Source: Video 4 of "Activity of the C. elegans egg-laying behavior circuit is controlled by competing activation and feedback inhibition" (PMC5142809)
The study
The authors record calcium activity and behaviour in freely moving adult hermaphrodites, and manipulate the cells of the egg-laying circuit with mutations, optogenetics and drugs, to learn what each cell type contributes. The HSNs are serotonergic motor neurons that synapse onto the vulval muscles.

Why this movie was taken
It is a behavioural test of stimulating the HSNs. The worm expresses Channelrhodopsin-2, a blue-light-activated channel, in the HSNs from the egl-6 promoter; the strain listed for this is in a lite-1 mutant background. Such worms are tested about 24 h after the late L4 stage. This is a single-panel greyscale view of one worm on an agar plate under a stereomicroscope; there is no fluorescent reporter to read. The recording lasts 90 s, with continuous blue light (about 470 nm) from 30 s to 60 s, and plays three times faster than real time. Printed text gives the state of the light. No scale bar is given.

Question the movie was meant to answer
Do the worm's egg laying and movement differ before, during and after blue-light stimulation of the HSNs, and if so, when?

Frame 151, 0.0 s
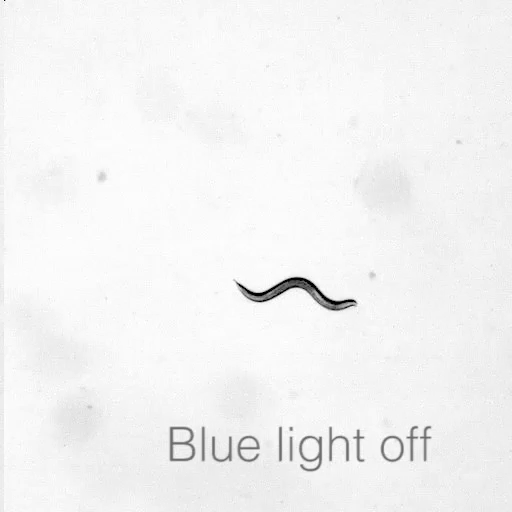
The egg-laying circuit of this adult hermaphrodite sits around the mid-body vulva. Two HSN motor neurons release serotonin and neuropeptides onto the vulval muscles, which open the vulva and expel eggs held in the uterus; the cholinergic VC neurons also synapse there, and the uv1 cells feed back inhibition. In other work, unstimulated worms keep this circuit mostly quiet, with active bouts of about two minutes separated by roughly twenty minutes, and forward speed often changes around egg laying. Here Channelrhodopsin-2 lets blue light depolarize the HSNs on demand, asking whether their activity is enough to start egg release and alter locomotion. The lite-1 mutation removes most of the worm's own avoidance of blue light, so a response is easier to assign to the HSNs.

The HSNs are not yet being driven, since the light is off. The body-wall muscles hold the alternating dorsal and ventral bends of a normal crawling posture, about one and a half waves from the finely tapered tail to the blunter end, probably the head. No eggs lie beside the worm, so there is no sign of recent laying here. One frame cannot give speed or direction, and neither HSN activity nor the vulva can be resolved.

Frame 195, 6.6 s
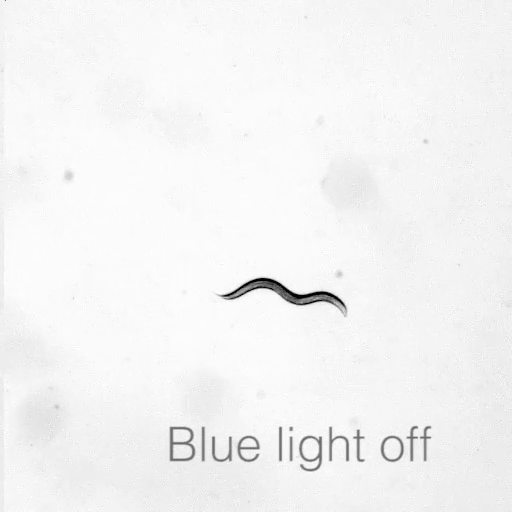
The body-wall muscles drive a short forward crawl and then the worm almost stalls, all before any light reaches the HSNs. Measured against specks on the agar, the worm advances by about 0.15 to 0.2 of its body length toward the blunt end, mostly between about 1 and 4 s, which confirms that end as the head. The head swings to one side and then the other, adding a new bend at the front, while the older mid-body bend stays at nearly the same place on the agar as the body slides through it. That is how a backward-travelling wave of contraction propels a worm with little slip. From about 4.5 s the head still flexes slightly but the bends barely progress, so the forward motor circuit is probably in a brief pause.

No eggs appear, consistent with a quiet egg-laying circuit. The baseline already includes spontaneous slowing, so a short pause under light would not by itself show an HSN effect.

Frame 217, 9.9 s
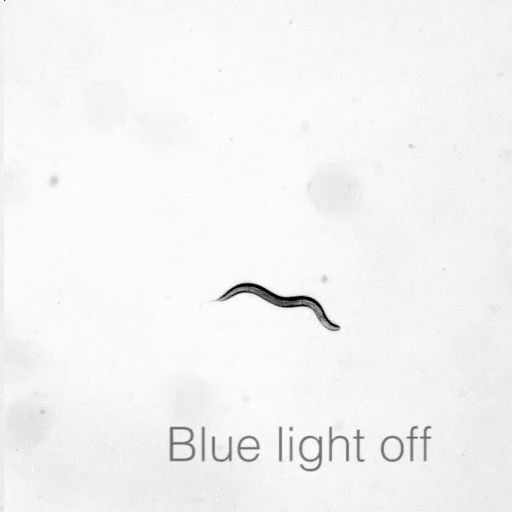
The forward motor circuit comes out of the pause slowly, still with no light on the HSNs. The head muscles first contract hard on one side, hooking the nose back by about 7.2 s. The head then uncurls and pushes forward until about 8.3 s, and by 9.9 s its tip flexes to the opposite side. Relative to the agar specks, the tail follows by a little under one-tenth of a body length, while the older mid-body bends hold their places and the body slides through them.

The deep hook is probably a spontaneous head swing like those worms use while exploring, and here it reseeds the propagating wave. It was not followed by a reversal, so an escape response is unlikely.

No eggs appear, so egg laying still looks quiet. Locomotion before stimulation is slow and intermittent, with clear head swings, which gives a variable baseline for judging any light effect.

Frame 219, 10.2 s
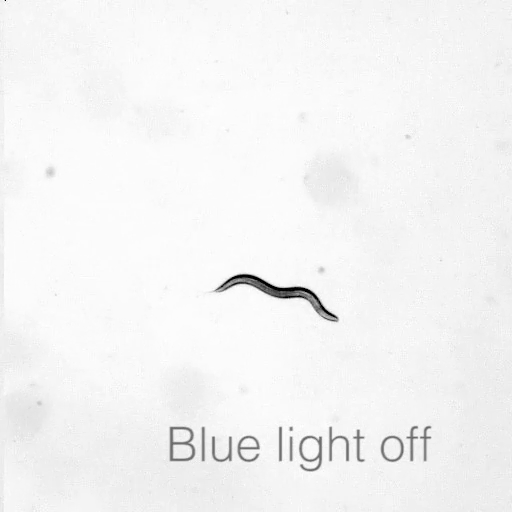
The worm barely advances over this third of a second, and the HSNs still receive no light. The apparent shift of the whole animal is shared by the specks on the agar, so the plate or camera moved and it is not crawling. Against those specks, the tail and mid-body bends stay essentially in place, so the body-wall muscles are holding the existing wave.

The one small change is at the head, where the flexed tip partly straightens and extends slightly along its path. Head muscles on the flexed side are probably relaxing as the opposing side takes over, a fine adjustment within the slow restart already under way. It is too brief to show whether this bend will travel backward.

No eggs appear, which remains consistent with a quiet egg-laying circuit.

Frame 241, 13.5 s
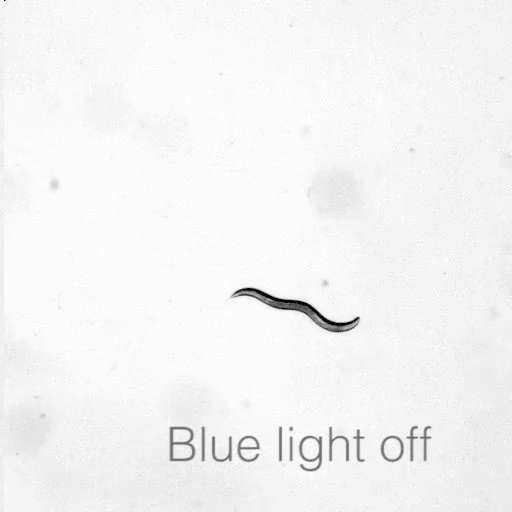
The forward motor circuit now sustains a slow crawl, still without light on the HSNs. Against the agar specks, the tail advances by about one-eighth of a body length in 3.3 s, with no reversal or clear pause. The side-to-side head flexion seen in the last two notes has become a true body bend: the head curls by 10.8 s, and the muscles behind it keep that curve as the worm pushes through, so by 13.5 s it forms a broad, deep bend. Older bends stay nearly fixed on the agar, and thus pass tailward along the body, as expected when motor neurons relay contraction backward.

The nose repeatedly curls and partly straightens on top of this bend, probably because head muscles make quick exploratory flexes while the slower body wave continues.

No eggs appear, so egg laying remains apparently quiet. The unstimulated baseline thus includes slow forward crawling as well as pausing.

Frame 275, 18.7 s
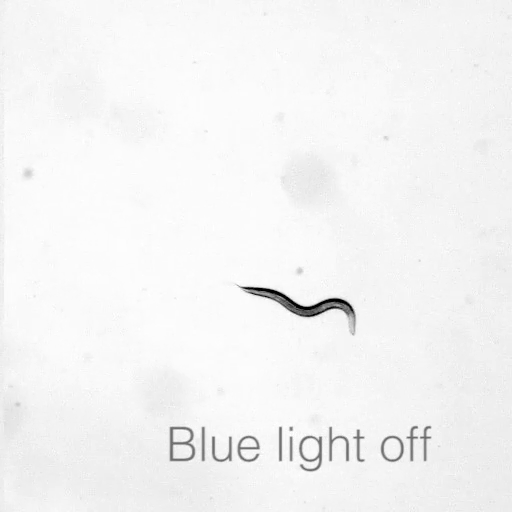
The forward motor circuit keeps running at a slow, fairly steady pace, still with no light on the HSNs. Measured against the agar specks, the tail advances by about one-fifth of a body length in 5.2 s, slightly faster than before, with no reversal or obvious pause.

The deep bend formed behind the head by 13.5 s stays nearly fixed on the agar while the body slides through it, so it now lies closer to mid-body. The old tail bend meanwhile flattens, as the wave runs out at the rear. At the front, the head straightens by about 15 s, flexes to the opposite side by 16 s, and is sharply bent by 18.7 s after a brief partial straightening. The opposing head muscles have probably taken over to start the next half-wave, with a deeper exploratory flex added at the tip.

No eggs appear, so stronger crawling has come without visible egg laying.

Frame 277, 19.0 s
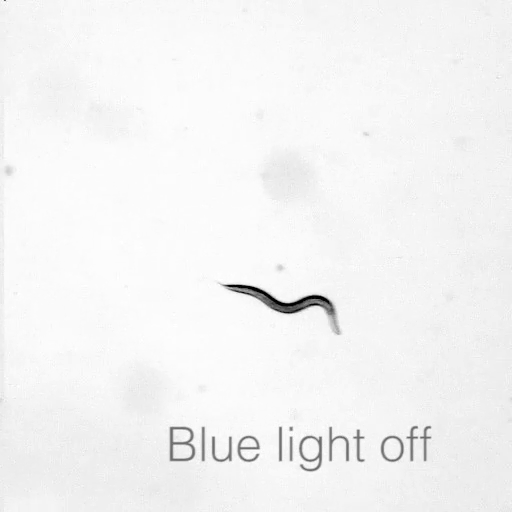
The worm's head muscles ease the sharp flex seen at 18.7 s, while the rest of the body wave holds its course, still without light on the HSNs. The specks on the agar shift together with the animal, so most of its apparent jump is movement of the plate or camera. Against those specks, the mid-body bend and the bend behind the head stay in place. The tail creeps forward by only about one-hundredth of a body length, roughly what the slow crawl of the last few seconds would give in a third of a second.

The nose swings outward and opens the bend slightly, probably as muscles on the flexed side relax and the opposing side takes over. This fits the quick exploratory head flexes described earlier, layered on the slower body wave, but it is too brief to show whether a new half-wave will follow.

No eggs appear beside the worm.

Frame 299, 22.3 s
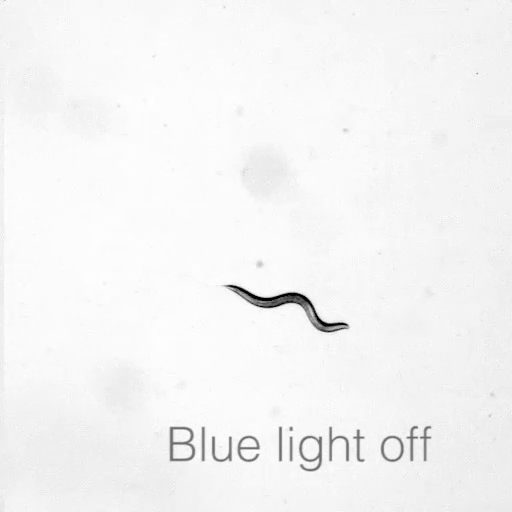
The forward motor circuit completes another half-wave at the front and keeps the worm crawling steadily, still with no light on the HSNs. Measured against the agar specks, the tail advances by about one-sixth of a body length in 3.3 s, similar to or slightly faster than the preceding crawl, with no reversal.

The head opening seen at 19.0 s did lead to a new bend. The tip begins to curl the other way by 19.6 s, briefly straightens at 20.0 s, then curves steadily until about 21.7 s. By 22.3 s the nose extends forward and the new bend lies behind it. The opposing head muscles have probably taken over, with motor neurons and muscles behind now carrying that curvature rearward. The two older bends stay almost fixed on the agar as the body slides through them.

No eggs appear, so the unstimulated worm is crawling actively without visible egg laying.

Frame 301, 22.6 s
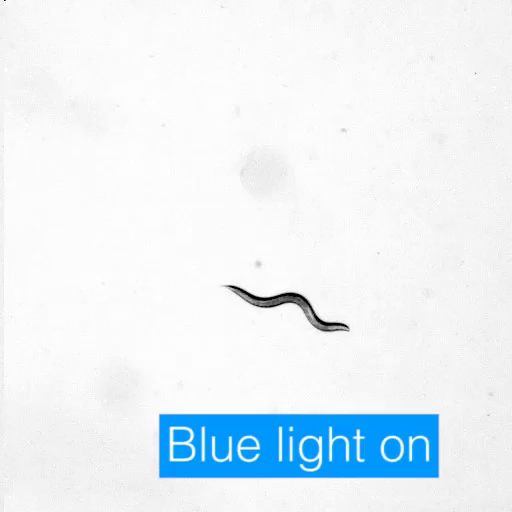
The HSNs should now be depolarizing, because the printed text switches to light on by about 22.4 s by the frame-derived time, and I will count responses from this switch. The stated 30 s fits this switch if the opening title card is counted in. Each label second is then only about two-thirds of a real second, so durations in these notes are label seconds unless marked as real. Channelrhodopsin-2 opens within milliseconds and lets cations into the HSNs, but they must then release serotonin and neuropeptides, and the vulval muscles must respond. Those steps probably need longer than the few tenths of a second seen here.

The worm shows no distinct response yet. Against the agar specks, the nose pushes forward slightly and its tip flexes to the opposite side, while the mid-body bends stay in place and the tail creeps forward by no more than about 2% of a body length. This matches the small head flexes and crawl seen before light. There is no abrupt recoil or reversal at light onset, as expected in a lite-1 mutant, though this is very early. No eggs appear.

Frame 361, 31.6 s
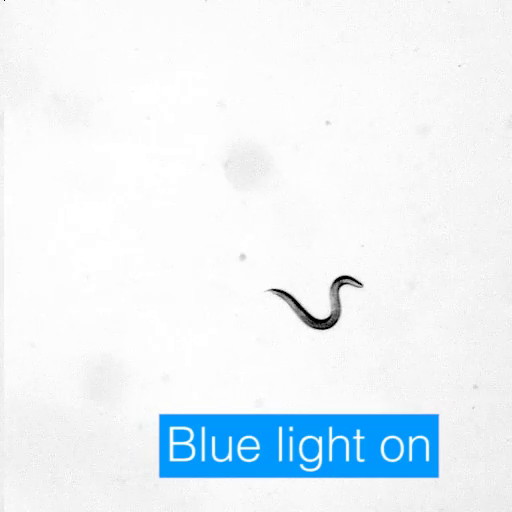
The HSNs have now been illuminated for about 9 s, yet the worm has released no visible eggs: none lie beside it or along its path. HSN serotonin and peptides may still be building vulval muscle excitability, or the muscles may be twitching without opening the vulva, which cannot be resolved here.

The forward motor circuit briefly falters, then recovers. Against the agar specks, the tail advances by nearly one-tenth of a body length by 24.1 s, and the worm then slows and almost stalls from about 25.5 to 28 s as the front bend flattens. The head next curls sharply to one side, and body-wall muscles carry this into a deep bend that turns the front of the worm steeply. The tail again gains about one-tenth of a body length every 1.5 s, slightly faster than the earlier crawl, and the head flexes the opposite way by 31.6 s.

The stall begins about 3 s after light onset, but a similar pause occurred before light. In other work, driving the HSNs acutely speeds forward crawling (PMC10081309), so a spontaneous pause is at least as likely as an HSN effect. No sustained locomotor change is clear yet.

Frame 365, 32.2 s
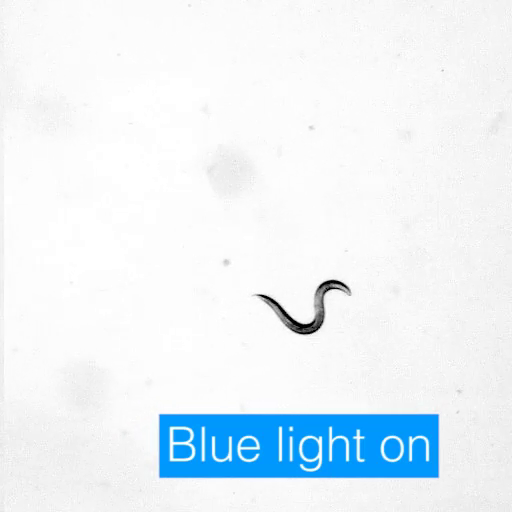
The forward motor circuit keeps the worm crawling, and after nearly 10 s of HSN illumination there is still no visible egg release. Measured against the agar specks, the tail advances by about 2–3% of a body length in 0.6 s. This is close to the pace before light, so the short interval shows no clear speed change, and the worm neither stops nor reverses.

The head muscles continue the flexion that had begun by 31.6 s. The nose first pushes forward, then curls further toward the same side, turning a tight hook into a broader arch. The muscles behind the head are probably joining the contraction, building the next half-wave, while the deep mid-body bend stays nearly fixed on the agar as the body slides through it.

Vulval muscle twitching without opening could be occurring unseen, so the absence of eggs does not show that HSN output has failed to reach these muscles.

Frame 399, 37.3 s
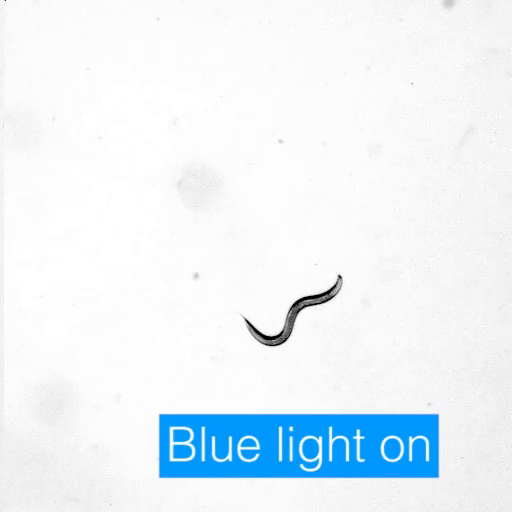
The forward motor circuit slows soon after the last note, about 10 s into HSN illumination, without stopping or reversing. Against the agar specks, the tail gains only about one-eighth of a body length in 5.1 s, and the body slides along its own curved track by a little under one-fifth. By the sliding measure this is a bit over half the pace at 27–31 s and about two-thirds of the crawl just before light.

The worm's head lifts out of the tight bend by 33.9 s, as muscles on the opposite side probably take over. After that, little new curvature follows. The nose flexes and straightens in small movements, the bend behind the head has flattened, and the deep rear bend stays almost fixed on the agar as the tail slides slowly into it.

An HSN cause is unsettled. In other work, driving the HSNs acutely raises forward speed, and slowing that depends on serotonin follows over minutes (PMC10081309), so this brief slowing is not the expected early effect. This worm also slowed spontaneously before light. After about 15 s of light there are still no visible eggs, so any slowing is occurring without detectable laying.

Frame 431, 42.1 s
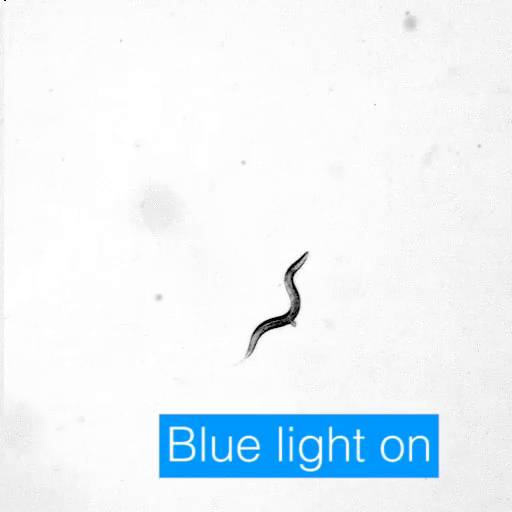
The vulva has opened and the worm appears to be laying its first visible egg, nearly 20 s into HSN illumination, or about 13 s in real time. A small body absent at 41.8 s projects from mid-body by 42.1 s, where the vulva lies, and still touches the worm. HSN-released serotonin and peptides have probably raised vulval muscle excitability until a contraction was strong enough to open the vulva. In other work almost 60% of worms respond within 20 s of HSN illumination (PMC5398689), so this delay is not unusual, though a spontaneous laying bout cannot be excluded from one egg. The egg emerges on the outside of the body bend, marking that side as ventral, so the body-wall muscles beside the vulva are probably stretched as it opens.

The forward motor circuit had already recovered: against the agar specks, the tail gains about 0.3 body lengths in 4.8 s, about twice the preceding pace. The head curl at 39.0 s has become the bend now near the vulva, and the head has since flexed the opposite way. The slowing was therefore transient, and this egg comes out during active crawling.

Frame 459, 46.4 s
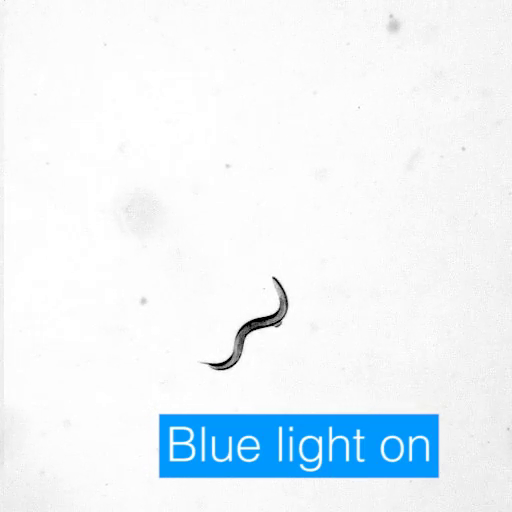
The worm finishes laying its egg and switches from forward crawling to a brief reversal, after about 24 s of HSN illumination. Between 42.1 and 42.9 s the head withdraws and the tail pushes out behind by roughly a tenth of a body length, measured against the agar specks. The egg stays almost fixed on the agar and turns to lie along the body. It now sits about a third of the way back from the head, so the vulva has backed away from it, confirming that it was released and not just protruding.

The worm then nearly stalls until 45.6 s, before the head curls again by 46.4 s with slight further backing. Command neurons have probably halted forward drive. In other work VC activity at egg release is linked to slowing, but a spontaneous reversal cannot be excluded. So crawling stopped within a second of the egg appearing. No separate second egg is clear, so any repeated HSN-driven laying is not yet visible.

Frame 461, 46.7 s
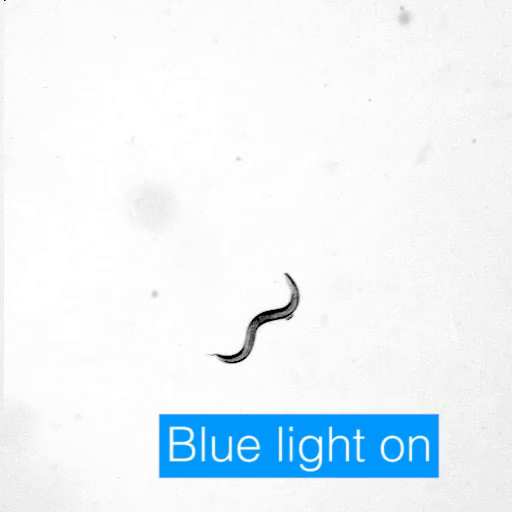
The worm is still backing slowly with its HSNs illuminated, so forward drive has not yet resumed about 4 s after the egg was released. Most of the apparent jump is shared by the agar specks. Against them, the nose withdraws by about 2% of a body length and the tail pushes out behind by roughly 1–2%, continuing the slight backing seen at 46.4 s. The mid-body bends stay nearly in place, as expected when the body slides back along its own track.

The motor neurons and command interneurons for backward movement are probably still active, although so small a displacement over 0.3 s cannot show whether a longer reversal is starting.

The egg stays nearly fixed on the agar beside the front bend, and no separate second egg is clear. The vulval muscles may be contracting again without opening the vulva, but this view cannot resolve that.

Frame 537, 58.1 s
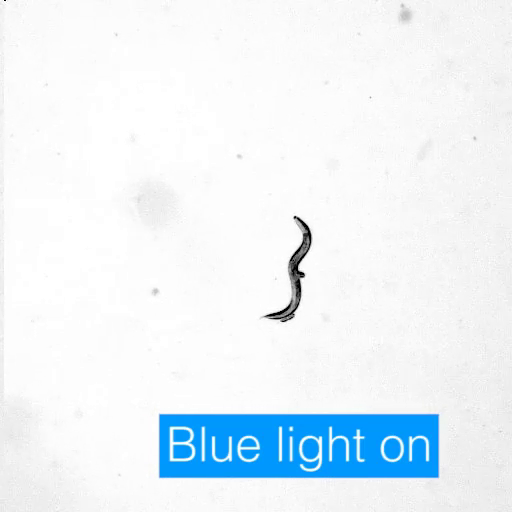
The egg-laying circuit is now in an active bout with the HSNs still illuminated: the worm lays a second egg and is pushing out a third. The second egg, absent at 50.4 s, projects from the vulva by 52.4 s and then lies on the agar beside the first. The third is absent at 56.1 s and protrudes from mid-body on the same, ventral side at 58.1 s. Three eggs in about 16 s, after none before light, make sustained HSN drive a stronger explanation than a single spontaneous event. The HSNs probably keep the vulval muscles excitable, so discrete strong contractions can open the vulva repeatedly.

Against the agar specks, the worm backs about another 0.15 body lengths by 48.6 s, then resumes forward crawling before the second egg. It keeps advancing after that egg, then slows: the tail gains about 0.2 body lengths from 52.4 to 54.3 s but only about 0.05 from 56.1 to 58.1 s. Reversal is thus not an obligatory part of laying. VC activity or released serotonin could contribute to this slowing.

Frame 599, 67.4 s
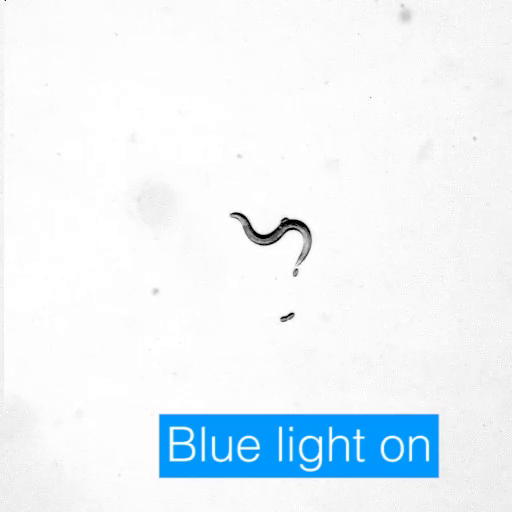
The egg-laying bout continues under HSN drive: the worm finishes laying its third egg and pushes out a fourth. The third egg stays fixed on the agar while the body slides past it, ending behind the tail. The fourth, absent at 66.8 s, projects from the ventral mid-body at 67.1 s and by 67.4 s lies flat against the body. Egg-laying events have come roughly 6–10 s apart, suggesting intermittent strong vulval muscle contractions, even though the HSNs are illuminated continuously.

The forward motor circuit almost stalls until about 59.6 s as the third egg emerges, then recovers. Against the agar specks, the tail gains about half a body length overall, fastest between about 61.3 and 62.8 s, so the slowing was brief and the fourth egg appears during crawling. The fourth emerges on the outside of a bend, but the third emerged on the inside of a shallow one, so ventral stretch is probably not required.

The light has now been on for about 45 label seconds, which equals the stated 30 s if each label second is two-thirds of a real one. In real time the four eggs then came about 13, 20, 24 and 30 s after light onset, or 4–7 s apart.

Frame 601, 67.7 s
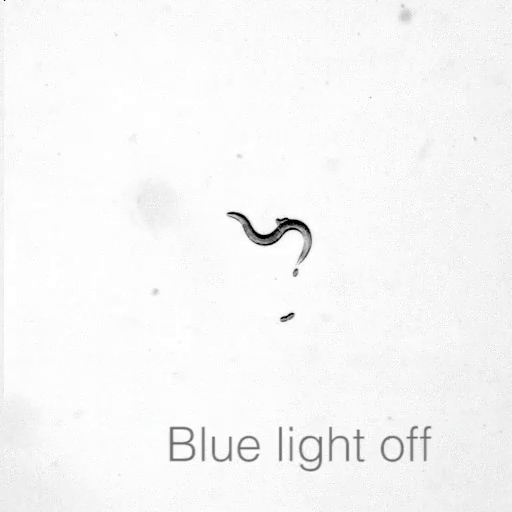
The HSNs have just lost their optogenetic drive, as the printed text switches to light off, and at the same moment the worm pushes out a fifth egg. The fourth egg lies flat along the ventral surface where it was laid, and a second body, absent at 67.4 s, now stands out from the vulval region just headward of it. Each earlier egg first stood out like this too. It comes within about 0.6 s of the fourth, far closer than the 6–10 s between earlier eggs, so one contraction or two in quick succession probably expelled both. The contraction that opened the vulva for this pair had begun under light.

Channelrhodopsin-2 closes within tens of milliseconds in other work, so its current should already have fallen. Serotonin and peptides already released, and the vulval muscle contraction under way, probably outlast it, so no immediate stop is expected.

The forward motor circuit shows no break at light-off: against the agar specks, nose and tail each advance by about 2–3% of a body length, which moves the vulva forward between the two eggs. The head straightens slightly, and the deeper bends stay in place. Whether laying now ends needs a longer interval.

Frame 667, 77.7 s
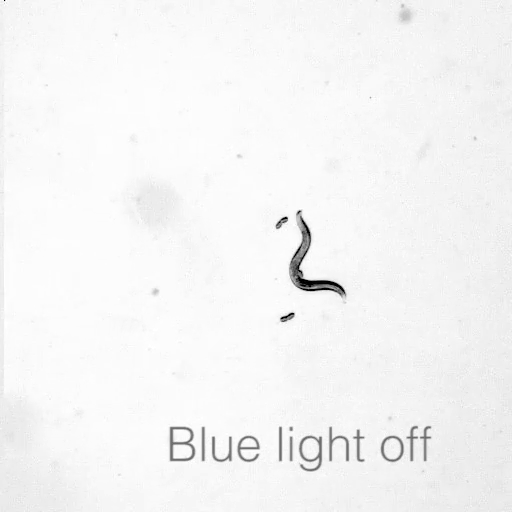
The egg-laying circuit produces no further egg after the pair at light-off, while the worm goes from a near-stall into a long reversal. The fifth egg has settled against the body beside the fourth by 68.3 s. Both stay fixed on the agar as the body backs away, and by 77.7 s they lie free as an end-to-end pair. Laying may have ended with HSN drive, but eggs came 6–10 s apart under light, so a gap of about 10 s (roughly 7 s in real time) is only suggestive.

The worm slows within about 1.5 s of light-off and barely advances until 72.5 s, with the head flexing from side to side. It then backs by about 0.6 body lengths, tail leading past the third egg. Backward command neurons have probably taken over. The reversal starts about 5 s after light-off (about 3 s in real time), so HSN withdrawal, an after-effect of laying and spontaneous switching all remain possible. In other work reversals also increased when HSN stimulation ended, though it was unclear whether this was a rebound effect outside direct HSN control (PMC10081309).

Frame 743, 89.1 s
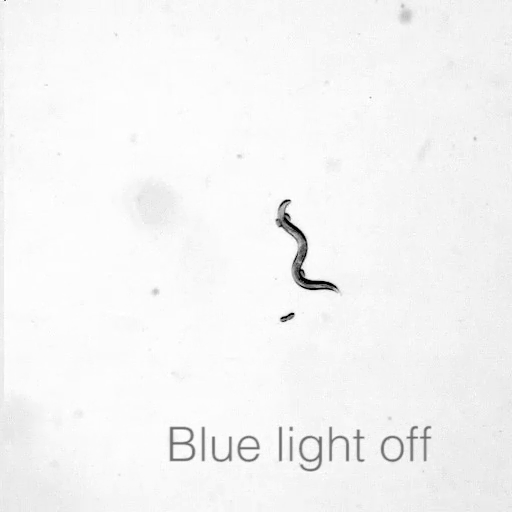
The egg-laying circuit stays quiet: no clear new egg appears by 89.1 s, about 21 s after light-off, or roughly 14 s in real time. That gap is at least twice the 6–10 s spacing of the earlier eggs under light, and it strengthens the case that laying stopped because HSN drive ended. It is still short, since in other work the first two eggs of a spontaneous bout are on average about 12 s apart (PMC5398689). Depletion of ready eggs or inhibition, for example from uv1 cells, could also contribute.

The locomotor circuit switches direction again. Against the stationary eggs, the tail first advances slightly as the head extends and curls. It then retreats by about one-fifth of a body length by 83.4 s, so the reversal was interrupted and not continuous. Forward crawling resumes by 85.3 s and recovers that ground by about 87 s, as the head reaches the last egg pair and then passes over it.

Five eggs therefore followed light onset, the first after nearly 20 s, and none preceded it. Speed varied in all three periods, but the worm never backed before light: every reversal came from the first egg onward. One worm supports an association of HSN drive with laying, and the reversals could follow from laying, HSN drive or its withdrawal, or chance.

